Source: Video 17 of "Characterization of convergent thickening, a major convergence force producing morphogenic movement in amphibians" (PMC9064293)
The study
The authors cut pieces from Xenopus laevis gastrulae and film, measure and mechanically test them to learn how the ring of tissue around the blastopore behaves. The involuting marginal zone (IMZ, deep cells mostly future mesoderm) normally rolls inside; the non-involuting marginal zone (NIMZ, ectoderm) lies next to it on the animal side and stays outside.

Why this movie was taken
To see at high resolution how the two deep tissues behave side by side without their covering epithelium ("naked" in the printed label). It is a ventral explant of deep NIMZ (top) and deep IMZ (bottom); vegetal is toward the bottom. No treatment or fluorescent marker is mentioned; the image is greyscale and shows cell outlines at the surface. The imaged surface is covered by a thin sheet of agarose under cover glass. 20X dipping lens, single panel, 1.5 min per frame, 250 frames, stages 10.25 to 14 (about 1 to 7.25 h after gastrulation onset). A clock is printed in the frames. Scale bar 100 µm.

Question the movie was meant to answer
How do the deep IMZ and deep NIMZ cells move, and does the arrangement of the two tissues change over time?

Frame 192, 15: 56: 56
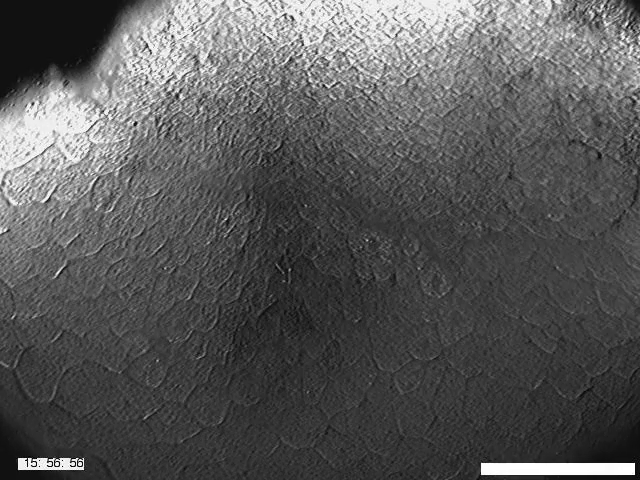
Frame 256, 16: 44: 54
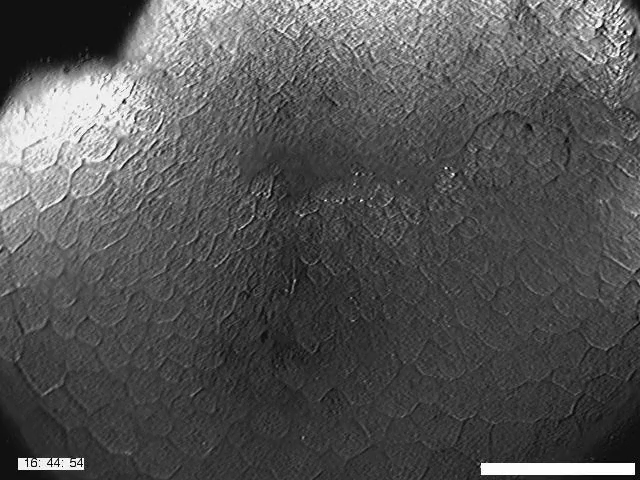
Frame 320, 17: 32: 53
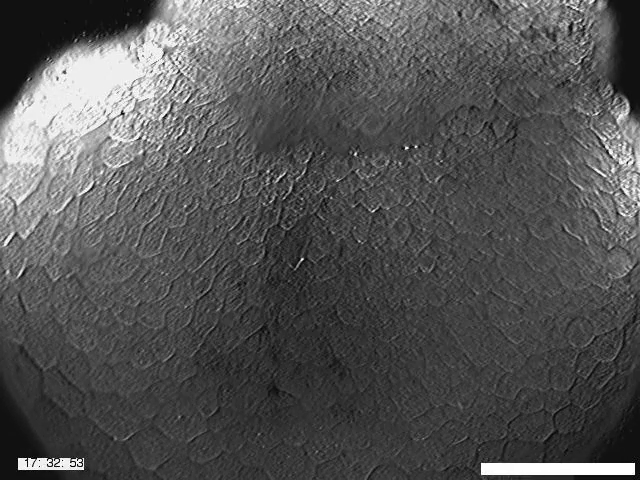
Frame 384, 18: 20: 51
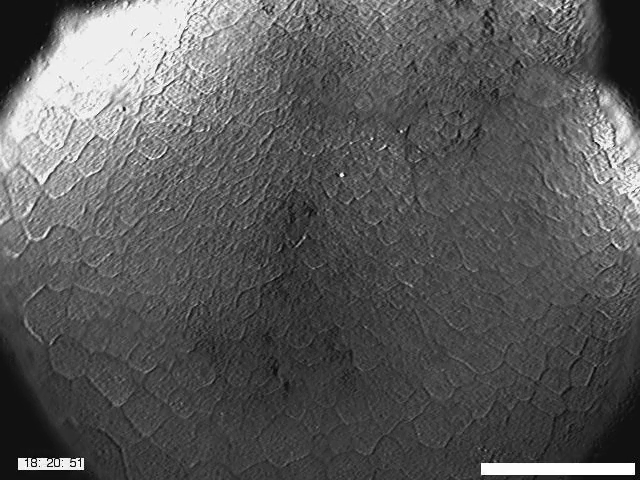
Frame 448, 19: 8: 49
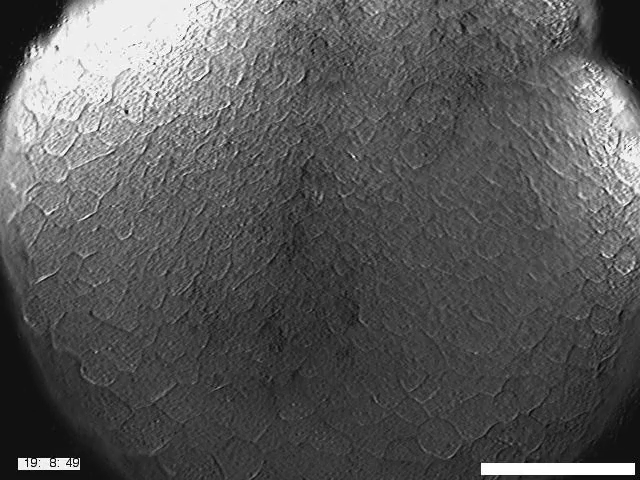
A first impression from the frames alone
Island cells show smaller facets and open crevices before the IMZ replaces them at the surface. Seen: smooth, broad facets in the island become smaller, knobbly and separated by dark gaps (frames 299-356), while IMZ cells a few diameters away stay tightly packed. The vegetal side disappears first. The remnant is outlined again around frames 384-412, then becomes indistinct by 498. Inference: local loss of contact or surface contraction may make these cells ingress or become easy to cover, so the seam would close partly because NIMZ-side cells leave, and not only because IMZ climbs over. Compression between the two flanks or divisions could also make the facets smaller.

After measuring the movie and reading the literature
Stray epithelial patch narrows, then gets covered
In one film, a small leftover patch of surface epithelium on a frog gastrula explant narrows about as much as the tissue beside it, its cells partly separate, and the two vanishing cells that could be followed did not shrink before disappearing at the edge of the advancing mesoderm.

Depth, adhesion and contractility cannot be tested in this movie, so the question of sinking or being overridden is answered only indirectly, from one patch.

The source paper says what the island is. The Video 17 legend describes a small patch of epithelium, much less motile than the deep cells, that appears about a third of the way in, moves with the NIMZ and is eventually covered by IMZ cells. It is not a group of deep NIMZ cells, and its covering is already reported.

The visible changes are partly as the first reader described. The patch narrows from about 128 to 75 px between frames 193 and 325, its vegetal rows go first, and few rough facets remain by 356. Dark clefts roughly double in area fraction while NIMZ just above shows no rise. Yet the main pit is present by about frame 209, and obliquely lit IMZ scores equally dark, so darkness is not proof of open gaps.

The timing and the meaning change on measurement. Flow over 12 patch boxes gives area ratios of 0.82 for frames 221-285 and 0.68 for 285-345. Twenty NIMZ boxes give 0.75 and 0.61, with wide spread; those just above the patch shrink less (0.75) than those to its left (0.56) after 285. The boxes overlap, and an earlier three-box test had two NIMZ boxes at 0.93. The safe statement is that the patch does not shrink more than NIMZ on the whole. Narrowing is mainly left-right, so regional convergence can explain most of the smaller facets.

The first reader's refuting test was whether cells keep their area until an IMZ edge passes. Two vegetal facets could be followed to disappearance, and neither shrank just before it. One animal facet did shrink, from about 90 to 48 µm², mainly at its vegetal end, where the edge arrives. Being covered could do this, but so could contraction. With the animal half held fixed, vegetal rows vanish over 269-315 while its scale barely changes, and an edge crosses at about 0.7 µm/min. Overriding by IMZ fits best; ingression is not excluded for the last animal cells.

Ventral IMZ also advances over NIMZ in Video 16. The grafted patch in Video 12 retreats and respreads, as in Fig 4E. No other opened movie has such a patch. The nearest other paper opened, on vegetal endoderm ingression (PMC5589415), concerns a different tissue. What remains unreported is cleft opening in one cornered patch, of low interest without repeats or markers.

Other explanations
1. Ingression or local surface contraction before replacement (first reader), about 12%. For: clefts rise; 1 animal facet halves after 307. Against: 0 of 2 vanishing vegetal facets shrank first; NIMZ shrinks as much. Needed test, not possible here: depth imaging.
2. Epithelial contraction or retreat where it meets IMZ, as in Fig 4B-E; about 25% as a contributor to the clefts, compatible with the main reading. For: grafts over IMZ fall to about 0.6 of area. Against: the patch is said to ride on NIMZ, where grafts spread.
3. Compression between flanks: the same narrowing in mechanical terms; fits Lx 0.78 against Ly 0.90 after 285. Force untested.
4. Division making facets smaller, about 5%: none clearly seen; too near the resolution limit to exclude.
5. Lighting or tilt: contributes to darkness (lit IMZ also scores dark); does not explain the fall in distances in both patch and NIMZ.

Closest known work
PMC9064293 (source; opened): same patch and same covering, plus epithelial contraction over IMZ in grafts. Left over: facet sizes, comparison with NIMZ, cleft opening, all from one patch.
PMC5589415 (opened): ingression-type migration of vegetal endoderm, with occasional apical constriction of surface cells. Different tissue; it states that ingression proper is absent from the vegetal epithelial layer.
PMC10171865 (abstract only): apical constriction before ingression in mouse, the pattern proposed by the first reader; not shown here.
PMC5537356 (abstract only): ectoderm-mesoderm separation in Xenopus; does not describe covering of a patch.

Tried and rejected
Splices or jumps: only pairwise duplication found. Onset at 285-299: rejected by outlines and flow. Patch-specific shrinkage: not supported by 20 NIMZ boxes; my earlier single matching NIMZ box was a selective comparison and is replaced. Shrinking before vanishing: 0 of 2 vegetal facets, but 1 animal facet did shrink. Forward-backward flow error: uninformative by construction, replaced by a synthetic test. Comparable patches in Videos 16 and 21: too coarse. Five searches gave no closer report.

